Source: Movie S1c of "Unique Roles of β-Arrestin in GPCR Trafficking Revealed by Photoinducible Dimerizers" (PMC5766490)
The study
The authors use a pair of plant-derived proteins, CRY and CIB, which bind each other under blue light and separate in the dark, to control when β-arrestin interacts with a membrane receptor, the β2-adrenergic receptor (ADRB2), in living cells, and to study how this affects the receptor's trafficking.

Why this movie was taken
It is part of the basic test of the light-controlled system, with no receptor ligand added. HEK293 cells stably express both fusion proteins. Red is the receptor fused to CIB (ADRB2-CIB), carrying a SNAP-tag labelled with an Alexa Fluor 647 dye before imaging. Green is β-arrestin 2 fused to CRY and mCherry (Arrestin-CRY), shown in false colour; overlap looks yellow. Single panel, confocal merge of the two channels, one image per minute. The printed clock runs from -5 to 30 min; the cells were stimulated with a 440-nm laser for 30 min, presumably starting at 0 min. Scale bar 20 µm.

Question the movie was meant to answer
Does blue light change where the receptor and β-arrestin are in the cell, and if so, when and where?

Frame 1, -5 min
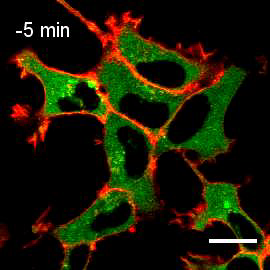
These HEK293 cells hold the two halves of an artificial switch in separate compartments: the receptor ADRB2-CIB in the plasma membrane and Arrestin-CRY in the cytosol. Normally, an agonist activates ADRB2, receptor kinases phosphorylate it, and β-arrestin then docks, uncoupling it from G protein and linking it to clathrin and AP2 for endocytosis. Here no ligand is given. Blue light should make CRY bind CIB, testing whether bringing arrestin to an unstimulated receptor is enough to move it.

At -5 min the system is in its dark, resting state. ADRB2-CIB outlines each cell, strongest at cell-cell contacts, where two membranes lie together, and on the filopodia-like protrusions and ruffles at free edges. Few receptor spots lie inside, so most labelled receptor is at the surface. Arrestin-CRY fills the cytoplasm fairly evenly and is excluded from the nuclei, as expected for β-arrestin 2, which carries a nuclear export signal. It forms no distinct rim; the mixed signal at some borders may just reflect cytosol lying closer to the membrane than confocal microscopy can resolve. A few cells already have bright arrestin patches or speckles near the nucleus, perhaps aggregates or protein on internal membranes, so later puncta must be judged against these.

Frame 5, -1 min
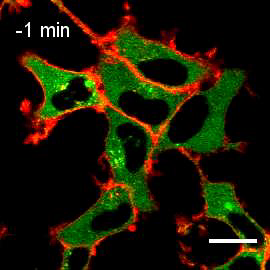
The switch stays open in the dark: over these four minutes Arrestin-CRY remains spread through the cytosol and out of the nuclei, with no build-up at the membrane, while ADRB2-CIB still outlines the cells. The two proteins therefore show little sign of binding without blue light. Imaging itself does not seem to trigger them either, as expected if mCherry and Alexa 647 are excited at wavelengths CRY hardly absorbs.

The cells are not static, though. Receptor-rich ruffles and protrusions at free edges reshape from minute to minute, probably through actin turnover, so receptor moving with an edge is not evidence of trafficking. The bright arrestin body beside the nucleus of the leftmost cell persists throughout, which fits a stable aggregate or organelle-associated pool. In the lowest full cell, a few receptor-containing spots near the nucleus become clearer by -1 min. They may be endosomes from slow constitutive uptake, or vesicles drifting into focus, and they set the background for judging light-driven internalization.

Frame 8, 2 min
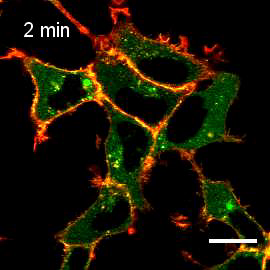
Blue light has closed the switch: Arrestin-CRY is leaving the cytosol and binding ADRB2-CIB at the plasma membrane, with no ligand present. At 0 min arrestin is still spread through the cytosol, but by 1 min the cytosol has dimmed and the receptor outline has gained arrestin signal, and by 2 min both changes are stronger. Photobleaching would not brighten the rim, and the leftmost cell's perinuclear arrestin body stays bright, so that pool is probably not free to exchange. Diffusion crosses a cell in seconds, so the minute scale probably reflects CRY activation and CIB binding.

The right-hand cell, with little receptor at its edge, keeps more cytosolic arrestin, suggesting that receptor number limits recruitment.

Small arrestin spots, some overlapping receptor, now dot the cytoplasm of the top and right-hand cells. They may be early endocytic vesicles, arrestin captured on receptor already inside, or light-induced CRY clusters. The receptor still mainly outlines the cells, so substantial internalization is not yet evident.

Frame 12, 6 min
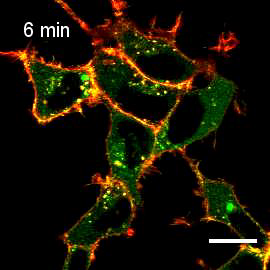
ADRB2-CIB is now probably being internalized together with Arrestin-CRY, still without ligand. From about 4 min, spots carrying both proteins appear just inside the leftmost cell's membrane and beside its nucleus. By 6 min they are larger and more distinct there, and in the top, upper central and lowest full cells. Alexa dyes are themselves membrane-impermeable (PMC8163392) and the dye was loaded before imaging, so the new spots most likely hold receptor that came from the plasma membrane. Their dual content favours endosomes over CRY-only clusters, and their growth could reflect early endosome fusion. Clustering of the few receptor spots already inside could add to them.

Agonist-activated ADRB2 binds arrestin only weakly and transiently (PMC9681205), and usually sheds it soon after, or even before, endocytosis. Here the CRY-CIB bond probably keeps arrestin attached to the vesicles. Recruited arrestin presumably supplies the link to clathrin and AP2, though neither is imaged.

Much receptor remains at the surface, so uptake is partial. The receptor-poor right-hand cell keeps diffuse arrestin and forms few mixed spots, supporting receptor number as the limit.

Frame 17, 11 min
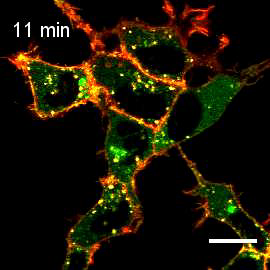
Receptor and arrestin are still being internalized together, and the compartments holding them are maturing. In the leftmost and upper central cells, the fine speckle beside the nucleus gives way over these minutes to larger, brighter spots containing both ADRB2-CIB and Arrestin-CRY; the top and lowest full cells also gain bigger spots. Fusion of small vesicles into early endosomes would explain this, though continued loading or CRY clustering could add to it.

The plasma membrane is changing too. From about 9 min, the fairly even arrestin signal along the upper central cell's borders breaks up into beads of arrestin and receptor, leaving stretches richer in receptor alone. Arrestin-bound receptor is probably gathering in clathrin-coated pits or in endosomes just beneath the membrane, while unbound receptor stays behind.

The spots keep their arrestin for minutes, supporting the idea that the light-held bond prevents its usual release. Much receptor remains at the surface, and the receptor-poor right-hand cell still has mostly diffuse arrestin, with only a few spots near its edge.

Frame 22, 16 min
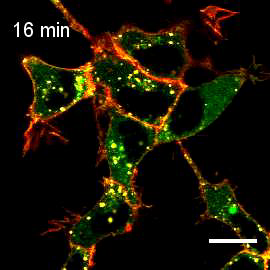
Receptor-arrestin complexes keep building up inside the cells, and the compartments carrying them are enlarging. The clearest change is in the lower central cell, whose arrestin-rich patch beside the nucleus gives way from about 13-14 min to large, separate spots containing both proteins. The lowest full cell also gains bigger mixed spots near its upper contact. Endosome fusion and inward transport along microtubules would explain this, though neither is resolved and movement through the focal plane may contribute.

The leftmost cell's arrestin body keeps its receptor-poor core, but by 15-16 min bright spots carrying both proteins press against it and partly cover it. Endosomes are probably crowding into the same perinuclear region rather than the body taking up receptor. The lower-right cell's body likewise stays mostly arrestin alone.

The leftmost cell pushes out new ruffles at its lower corner from about 12 min, while its upper corner retracts. These protrusions are rich in receptor but poor in arrestin. The right-hand cell's protrusions, by contrast, carry relatively more arrestin for their receptor, and this cell still has plenty in its cytosol. That contrast suggests recruitment to new membrane depends on how much free arrestin a cell has left. Otherwise the right-hand cell is little changed.

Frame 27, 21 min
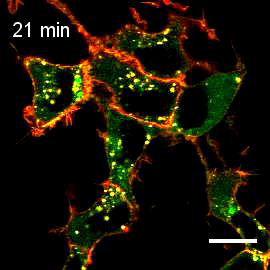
Most cells are moving from rapid uptake toward a slower phase, in which receptor and arrestin stay together on internal compartments and are redistributed. In the leftmost cell, mixed spots beside the nucleus become more numerous and rounder, and in the lowest full cell they gather between the upper contact and the nucleus, as expected if early endosomes fuse and move inward. The top cell is later: its mixed spots brighten and enlarge clearly only by 19-21 min. The lower central cell keeps about as many spots, but the largest look smaller by 20-21 min, through movement out of focus, fission, or both.

The leftmost cell's lower edge looks richer in receptor relative to arrestin, but mainly because ruffling piles receptor-rich membrane there; arrestin at that edge does not fall. Along the upper central cell's contact with the top cell, arrestin stays at the lower, beaded level it had by 16 min, so no further depletion of the surface is evident.

The right-hand cell gains one bright mixed spot at its tip by 20-21 min but keeps its diffuse arrestin, so its response is weak rather than absent. The lower-right cell's arrestin body stays compact and carries little receptor, while the cell sends receptor-rich ruffles toward the right-hand cell.

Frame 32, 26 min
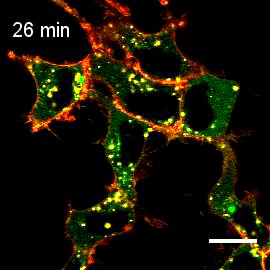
Receptor and arrestin remain together on internal compartments, which are now mostly shifting and enlarging rather than spreading to new places. In the lowest full cell, two mixed spots over the nuclear region draw together by 25 min and appear as one larger spot at 26 min, with arrestin signal close to that of the two combined. This is the most direct sign so far of endosome fusion, although two vesicles docked closer than the microscope can resolve would look the same. In the leftmost cell, large mixed spots stand beside the perinuclear arrestin body from 24 min, consistent with endosomes gathering around it.

Arrestin persists on these compartments under continued light, and receptor still lines the surface, so uptake remains partial. The right-hand cell gains a few mixed spots along its lower border but keeps its diffuse arrestin.

Actin-driven remodelling probably continues separately: the leftmost cell's lower ruffles expand until about 24 min, then shrink, while the lower-right cell extends toward the right-hand cell, its arrestin body still compact. From about 23 min, small dark pockets lined by receptor also open along the contact between the top and upper central cells, perhaps where the two membranes part.

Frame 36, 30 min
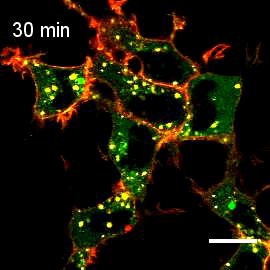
Under continued light, receptor and arrestin stay together on large endosome-like compartments. In the leftmost cell, clustered mixed spots on both sides of the nucleus resolve by 30 min into distinct round ones. Beside them the compact body of arrestin still carries little receptor, so endosomes crowd around this body without merging with it. In the lowest full cell, the large spot over the nuclear region stays single through 30 min, which favours fusion over brief docking. Another pair at the cell's far end only comes side by side at 29 min: at 30 min one spot is bright and a fainter one still lies next to it, so not every close approach ends in fusion.

Where the top and upper central cells meet, a receptor-lined, arrestin-poor loop enlarges from 27 min to about 6 µm across. Its dark interior suggests a fluid-filled vacuole or a gap opening between the membranes, not an arrestin-carrying endosome. New receptor-rich ruffles also appear, especially at the leftmost cell's upper corner.

The right-hand cell still holds mostly diffuse arrestin, but a large mixed spot now sits beside its nucleus, so even this cell is accumulating complexes slowly. Overall, light recruits arrestin within minutes, then receptor probably follows it inside, though much stays at the surface. Reversal in the dark is not tested here.

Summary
In these HEK293 cells, blue light replaces the agonist: CRY binds CIB and brings β-arrestin 2 to unstimulated ADRB2. In the dark (-5 to -1 min), receptor outlines the cells while arrestin fills the cytosol outside the nuclei. By 1-2 min of light, arrestin has dimmed in the cytosol and joined receptor at the plasma membrane. From about 4 min, spots carrying both proteins appear inside, distinct by 6 min. By 11 min they are larger, and the upper central cell's border has become beaded, probably as complexes gather in coated pits or endosomes just below the membrane. In the leftmost, both central and the lowest full cells, the area of receptor spots grows roughly fourfold by about 15 min and then levels off; the top and right-hand cells gain theirs later, after about 20 min. By 30 min several cells hold large, round mixed compartments, probably partly through endosome fusion. Arrestin stays on these compartments, presumably held by the light-dependent bond, whereas ADRB2 normally binds it only transiently (PMC9681205). Much receptor remains at the surface, and the receptor-poor right-hand cell keeps mostly diffuse arrestin.

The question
Yes for arrestin, and very probably for receptor. Arrestin recruitment is clear: the -5 and 2 min frames show it moving from the cytosol to the receptor-bearing membrane within two minutes of light. Receptor then appears with arrestin in internal spots from about 4 min, plainly at 11 min and in larger compartments at 21 and 30 min. Internalization is the likely reading, because the label starts almost entirely at the surface and Alexa dyes do not cross membranes (PMC8163392); still, no endosome marker confirms it, and a few spots existed before light. The stable dark baseline supports light as the trigger, but this movie has no prolonged dark-only or CIB-lacking control and does not test reversal. The study's Movie S2 does show reversal: after about 30 min, apparently when the light goes off, arrestin spots fall by about half within 15 min as arrestin returns to the cytosol, while most receptor spots remain. That supports the light-held bond as what keeps arrestin on the compartments.

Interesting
1. Receptor-rich ruffles are often arrestin-poor. The leftmost cell's ruffles gain arrestin in the first minutes of light, its later ones hold less, and the right-hand cell, with spare cytosolic arrestin, has protrusions with relatively more. This favours a limited arrestin supply, partly tied up on endosomes, over protrusions excluding it, though differing receptor density could also explain it. The pattern is fairly clear, the cause uncertain. Measure arrestin/receptor ratios against a membrane dye, then vary arrestin expression or block endocytosis with a dynamin inhibitor.

2. Compact arrestin bodies in the leftmost and lower-right cells carry little receptor and persist through light, although mixed endosomes crowd around the leftmost one. They may be aggregates, or arrestin on a centrosomal or other perinuclear structure. I am confident they persist but not what they are. Test with photobleaching recovery and centrosome, Golgi and aggresome markers.

3. Mixed spots enlarge, and in the lowest full cell two become one at 26 min, with about their combined arrestin signal, and stay single to 30 min. Persistent arrestin might delay receptor recycling or favour fusion, but CRY clustering, which is promoted when CRY2 is held at membranes (PMC5482817), could also enlarge spots. Confidence is moderate for growth, low for mechanism. Image Rab5, Rab11 and Rab7 in fast 3D, then switch off the light and ask which compartments the remaining receptor occupies and whether it returns to the surface.

